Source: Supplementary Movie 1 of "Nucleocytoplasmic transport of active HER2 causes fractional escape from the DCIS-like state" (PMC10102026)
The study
The authors use human MCF10A-5E breast epithelial cells carrying two engineered receptors, one with the intracellular part of human EGFR and one with that of rat Erbb2 (HER2). The synthetic ligand AP21967 (AP) joins the two into an active pair. They ask how this signalling affects the organisation of multicellular structures in 3D culture.

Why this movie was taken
It follows individual structures of the engineered line (B2B1) over time after AP is added. According to the methods, cells are grown on matrigel for 6 days before 0.5 µM AP is added. Imaging is brightfield, with no fluorescent markers, in a single panel. Each rounded object is a multicellular 3D structure. Hours of AP treatment are printed at lower left, starting at 0 hr. Scale bar 100 µm. The frame interval is not stated. The last usable frame looks like a blend of two time points, with overlapping clock digits, so its time is uncertain.

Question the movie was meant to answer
How do the size and shape of individual structures behave over time after AP is added, and are all structures alike?

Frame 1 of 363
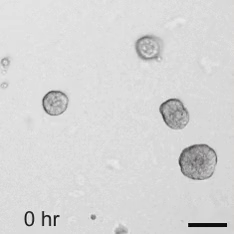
The MCF10A-5E cells have spent six days on matrigel, where breast epithelial cells like these normally divide from one or a few founders into a compact ball. Six days is probably before full arrest: in ordinary MCF-10A cultures the balls kept enlarging, still spherical, until about day 12, and caspase-3 activation, a sign of the cell death that helps clear a lumen, was absent at day 6 and present by day 12 [PMC2666639]. The baseline here is therefore a round structure that may still be growing by itself. AP21967 will bridge the engineered EGFR and Erbb2 tails, which should let the kinases activate one another and probably drive Ras-ERK and PI3K-Akt signalling without natural ligand, pushing cells toward division and motility.

At 0 hr, the structures are cohesive, with smooth, sharply bounded edges and no cells invading the gel. They already differ before the heterodimer could have acted: two are about 65 µm across, one is roughly 100 µm, and a fourth is elongated and slightly indented, perhaps from two merged clusters or uneven growth. Their granular interiors suggest packed cells, though brightfield cannot establish polarity or a lumen; the upper structure's paler centre may simply reflect focus. The tiny bodies at the edge are probably single cells or debris. This starting variation matters when comparing later responses.

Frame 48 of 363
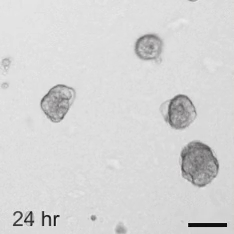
After 24 hours of AP, three of the four structures have left the smooth, compact state, and they have done so unevenly. The left-hand structure has changed from a 65 µm ball to a lobed body nearly 100 µm long, and the largest has lengthened to about 120 µm with little added width and a bumpier edge. The indented one has become a smoother oval, shifted by roughly 20 µm, with modest size gain. The pale crescent beside it is a leftover of the 0 hr image, not a bleb.

Lopsided expansion suggests that some cells divide or move more than their neighbours, probably through ERK and Akt signalling from the heterodimer; spreading on the gel could add to it. Cells stay together, with no clear invasion. The upper structure remains round at about 65 µm, perhaps because of weaker receptor expression or fewer cycling cells. With only two sampled times and no untreated structures, neither onset nor AP-dependence can be established here.

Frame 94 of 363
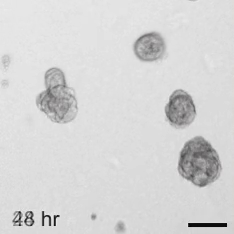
The left-hand structure has given up its single body and broken into lobes. By about 48 hours of AP, a blunt, finger-like lobe some 50 µm wide projects roughly 50 µm from the rest, and two broader lobes stand out on other sides; the undivided body still visible beneath them is the fading 24 hour state. The smooth, rounded tips suggest that cells are advancing together with their junctions intact rather than escaping singly. Local proliferation, collective migration or weakened patches of basement membrane could each produce such lobes, and brightfield cannot separate them.

The response remains unequal. The largest structure has expanded to about 130 by 110 µm with a lobed margin, while the oval one has gained only a small cap. The upper structure has gained about a quarter in outline area yet stays rounded, so it can enlarge without budding, perhaps because its cells respond more evenly or signal more weakly.

Because the 24 and 48 hour images overlap, crossed outlines inside the bodies are not reliable cell borders, and when the lobes began is unknown.

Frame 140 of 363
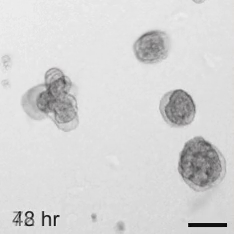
The left-hand structure is being remodelled as separate lobes rather than growing as a single ball. At 48 hours its cells form three lobes joined at a narrow centre. As the 72 hour state appears, the smallest, flank lobe gives way to a smooth bulge roughly 95 µm tall, and the lower lobe reaches further into the gel. The finger-like lobe seems shorter or swung aside, so protrusions may be reshaped or reabsorbed rather than simply lengthening. Local division or collective movement could each swell a lobe. The bulge looks pale only because its image is still fading in, so this says nothing about a cavity or fluid inside it.

The other structures mostly fill out. The oval one's indented flank now bulges outward, and the largest gains a smoother, rounder margin on one side, so irregular shape at 48 hours did not commit them to branching. The upper one extends modestly and stays rounded. Because 48 and 72 hour images overlap here, growth and displacement cannot be fully separated.

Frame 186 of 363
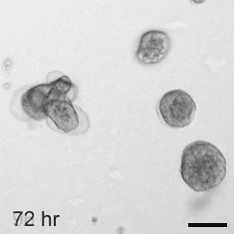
By 72 hours of AP, the left-hand structure has enlarged as distinct lobes while its neighbours have rounded up, so the responses are diverging in shape. Its flank lobe, about 90 µm tall, is dense and grey, probably packed with cells. The lower lobe is now a blunt cylinder roughly 85 µm long, whereas the former finger is shorter and angled differently, which fits lobes growing and being reshaped at the same time. Smooth edges suggest the cells remain joined.

The neighbours have not stopped growing, however. The oval structure has become a nearly round 95 µm ball, with about 30% more outline area than at 48 hours, and the largest has smoothed its margin while expanding by about 15%, to roughly 135 by 115 µm. Cortical tension and cell-cell adhesion could have evened out their surfaces as cells were added and rearranged. The upper structure, about 85 µm across, stays compact apart from a slight notch.

Faint 96 hour outlines suggest the left structure's lobes will extend further.

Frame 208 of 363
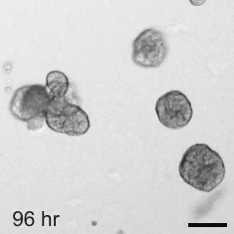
Between 72 and 96 hours of AP, the left-hand structure keeps expanding through its lobes, adding about half to its outline area, while the two round structures nearest the scale bar stop enlarging, so growth has become uncoupled from one structure to the next. Its lower lobe lengthens from about 85 to 120 µm, its flank lobe extends outward to about 100 µm across, and the former finger swells into a rounded bulb joined by a narrower neck. Cells may be dividing and rearranging within each lobe while adhesion or matrix constrains the junctions between them; smooth outlines still argue against single-cell escape. Small blurred bulges beside the lobes may be further buds above or below focus. The flank lobe's pale rim could be a thinner cell layer, fluid or defocus.

The oval structure stays near 95 µm. The largest draws in slightly, from about 125 to 117 µm in mean diameter, and gains a shallow notch, so cell loss, tighter packing or a turn of the structure may now outweigh any division. Darker internal creases could be folds or boundaries between cell groups. The upper structure grows slightly and becomes more angular, without budding.

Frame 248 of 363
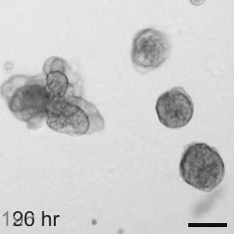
The left-hand structure is still extending at several fronts at once, so the branching response has not saturated by what is probably 120 hours of AP. The incoming outline puts the lower lobe's tip and the bulb's tip each nearly 40 µm further out, and the flank lobe at least 25 µm further, where it meets the limit of the field. Growth at separate ends suggests that cells in each lobe keep dividing and pushing or migrating outward together, presumably under sustained heterodimer signalling. A continuous edge now seems to link the flank lobe to the bulb, so the cleft between them may be filling in, or one lobe may overlie the other. The lower tip looks more angular than before, but no single cells are clearly leaving.

The other three do not behave alike. The upper one gains a pale cap about 15 µm deep, the oval one a cap of roughly 10 µm, and the largest only exchanges its notch for small bumps without net growth. The new lobes look pale because two time points overlap, so their paleness is not evidence of hollowness.

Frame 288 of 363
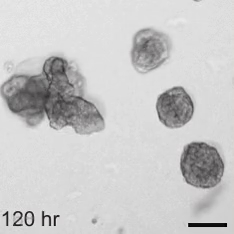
By 120 hours of AP, the left-hand structure is subdividing its lobes as well as lengthening them. The lower lobe now reaches about 150 µm, but its smooth underside has become a notch between a small knob and a broad, ragged tip, so cells have rearranged or withdrawn there while others advanced. The tip is still paler without the overlap, which suggests fewer cell layers. The bulb and its neck have become a knobbly column, and the flank lobe now contains several rounded parts. The small ring-like body seen within it lies within about 10 µm of where a single cell or piece of debris sat just outside the lobe at 96 hours, so the lobe has probably grown over or around that body; a new cavity is less likely. The roughening probably reflects uneven division and motility, with looser cortical tension or adhesion, yet no cell is clearly escaping.

The oval structure is about 100 µm across. The largest is bumpier but no bigger, so it has stopped gaining area while its surface still rearranges. The upper one is larger than at 96 hours and angular, with a paler rim that may be a thin outer layer or defocus, but it is unbranched.

A faint incoming arc above the flank lobe hints at further expansion.

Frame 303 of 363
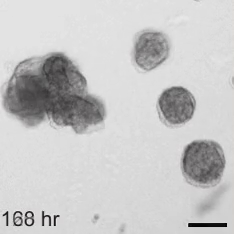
The left-hand structure now spreads outward more slowly, thickens and partly fills its clefts. In the incoming outline, which the overlapping clock digits suggest is 168 hours, a broad arc joins the flank lobe to the bulb, and a rounded bulge fills part of the gap between the bulb and the lower lobe. Its outline area, which had grown about 40 to 70% per day, gains less than 20% over these two days, and its overall span hardly changes at about 260 µm. Yet the mass becomes clearly darker, which the oval and largest structures do not, so cells are probably stacking into more layers above and below the plane. The ragged lower tip survives only as a fading 120 hour remnant. Its cells may keep dividing while the lobes widen and coalesce, with adhesion and cortical tension rounding parts of the surface. Rotation of the structure could also hide a lobe.

The three compact structures do not enlarge. The oval and largest become smoother balls, about 95 and 110 µm across, and all three lose roughly a tenth of their outline area, though refocusing may explain part of this for the upper one. Any division there is probably balanced by cell loss or tighter packing.

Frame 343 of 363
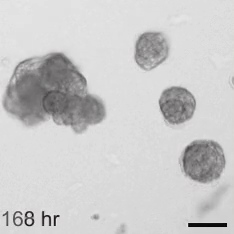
By 168 hours of AP, the structures have ended up in different states: one is a multilobed mass about 260 µm across, while the other three remain compact at roughly 85 to 115 µm. The 65 µm ring now inside the lobed structure matches its 0 hr outline, so it is probably the first image fading back in rather than a cavity or new bud. That shows how far this structure has spread from a ball that began no larger than the upper one, which suggests starting size alone did not decide the response. Differences in receptor level, cell cycling or local matrix remain possible.

The lobed structure's cells remain together. Its upper lobes share a broad margin, but the lower outgrowth keeps several rounded knobs and a cleft beside the flank lobe, so infilling is incomplete and the structure has not rounded up into one ball. Dense regions probably contain many cell layers, and the paler granular edges fewer. Without untreated structures, AP-dependence remains unproven here.

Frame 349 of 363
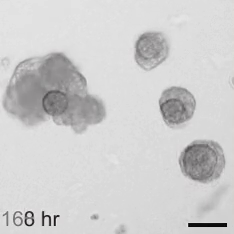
No structure grows or moves in this interval. The 168 hour image is fading into the 0 hr image, and matching rings now lie inside all four structures, which confirms that they are starting outlines rather than cavities or rejected cells.

The overlap compares each structure with its own start. The lobed one has expanded roughly tenfold in projected area. The compact ones have gained far less: about twofold for the upper one, 1.6-fold for the oval one and 1.3- to 1.4-fold for the largest (about 95 to 110 µm). If they are near-spherical, that is about one and a half to nearly threefold in volume, or very roughly one net doubling. So they were not inert: growth occurred while their cells stayed rounded together. That much could happen without AP, since ordinary MCF-10A balls also keep enlarging as spheres until about day 12, the equivalent of about 144 hours here [PMC2666639]. Branching probably needs something beyond added cells, such as local motility or weakened matrix.

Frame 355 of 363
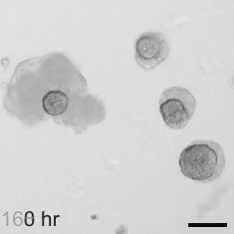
The structures show no growth or movement here: the 168 hour image keeps fading into the 0 hr one, so the emerging balls are not cells rounding up or regressing.

The clearer starting outlines show that the lobed structure expanded on several sides. Its cells reached nearly 100 µm beyond the original ball on both flanks and toward the upper lobes, but only about 45 µm on the side with the cleft. That fits several separate fronts of division or collective movement better than one dominant bud.

The compact structures also sit off-centre from their starts. The largest shares its starting edge on one side and extends about 20 µm on the other, and all three shift partly in the same direction. A bystander speck in the gel shifts about 8 µm that way too, so drift of the gel or imperfect image alignment contributes. Lopsidedness alone is therefore weak evidence for locally stronger growth; what sets the responder apart is its lobing and far greater expansion.

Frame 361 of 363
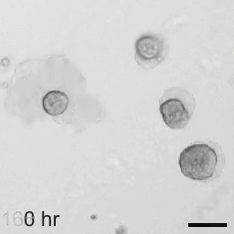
The structures are not regressing: the 168 hour image has almost faded out over the 0 hr one, so the lobed mass disappears without its cells dying or retracting. No growth or movement can be read from this interval.

The nearly clean starting state does show that early shape was no better a guide to outcome than size. The future lobed structure began as a smooth, sharply bounded 65 µm ball, with at most a faint internal crease, whereas the visibly indented one became a rounded, compact body. Whatever made the responder's cells push out several lobes was therefore not evident in its outline. It may lie in receptor levels, the balance of the two receptors, cell cycling or local matrix, none of which brightfield reports. One lobed structure among four shows unequal responses, but gives little idea of how common each is.

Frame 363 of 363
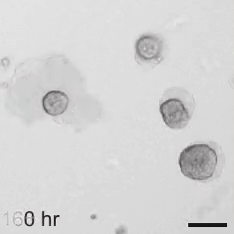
The structures do not change here. The faint 168 hour outlines around the sharp 0 hr bodies are still dissolving, so this is no biological reversal.

Taken together, the sampled times show that the structures did not respond alike to the same AP dose. One ball turned into a multilobed mass about 260 µm across, with its cells apparently still joined, while three enlarged modestly and stayed compact. Two of those three were irregular at 24 to 48 hours and then rounded up, so early unevenness was reversible, and lasting lobes probably required outward division or collective movement to keep outpacing the tension and adhesion that round a cluster. Differences in receptor dose or matrix could set that balance, but this is a guess. Because the images are about a day or more apart, faster steps such as individual divisions or the birth of a bud cannot be seen, and without untreated structures the movie alone cannot tie the lobing to the heterodimer.

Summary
MCF10A-5E cells on matrigel form cohesive balls, in which adhesion and cortical tension oppose the outward push of dividing or moving cells. AP should pair the EGFR and Erbb2 tails and probably drives ERK and Akt signalling, which this movie does not report; in MCF10A cells, active rat ErbB2 raised phospho-Akt and phospho-ERK and gave disorganised multi-acinar structures [PMC2754445]. At 0 hr the four structures were compact, about 65 to 100 µm across, one of them indented. By 24 hr the left-hand one was lobed, and by 48 hr it had three lobes. From 72 to 120 hr its lobes lengthened, swelled and subdivided. By 168 hr it was a mass about 260 µm across that had spread more slowly but become denser, with clefts partly filled and no cells clearly escaping. The other three stayed compact: the indented structure and the largest became irregular and then rounded up, while the upper one roughly doubled in area and turned angular. All three lost a little area after 120 hr and ended at roughly 85 to 115 µm. The closing return to small balls is the 0 hr image fading in, not regression.

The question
The structures are not all alike: under the same AP dose, one expanded roughly tenfold in projected area and became multilobed, while three gained about 1.3- to 2-fold and kept compact outlines. Frame 1 shows the shared compact start, frame 140 the three lobes at 48 hr, frame 288 the divergence at 120 hr, and frame 349 the 168 hr outcome laid over each starting outline. The movie clearly answers that size and shape responses differ within this field. It answers only partly how each structure changes, because it samples seven times, a day or two apart, and fades between them. It cannot give the frequency of responders, and without untreated structures it cannot attribute the lobing to AP. The compact structures' growth need not be a response at all, since ordinary MCF-10A balls enlarge as spheres until about day 12 of culture [PMC2666639].

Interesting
First, starting size and outline did not foretell lobing: the responder began as a smooth 65 µm ball, much like the upper structure. Hidden differences in receptor dose or balance could decide the outcome. The mismatch is clear, but four structures are few. Tagging both receptors and measuring them before AP, across many structures, would test this.

Second, early irregularity reversed: the indented structure rounded up by 72 hr, and the largest was smooth again by 168 hr. Tension and adhesion may restore roundness unless outward growth outpaces them. I am fairly confident of the shapes, less of the cause. Mild myosin or E-cadherin inhibition with frequent 3D imaging should show whether rounding fails.

Third, the largest structure peaked at 72 hr, at about 125 µm in mean diameter, and drew in to about 110 µm by 168 hr, losing about a fifth of its area while the lobed one kept growing. Cell loss, compaction or rotation could explain this; I am fairly confident of the loss of area, less of the cause. Nuclear and caspase reporters, with volume imaging, would separate them.

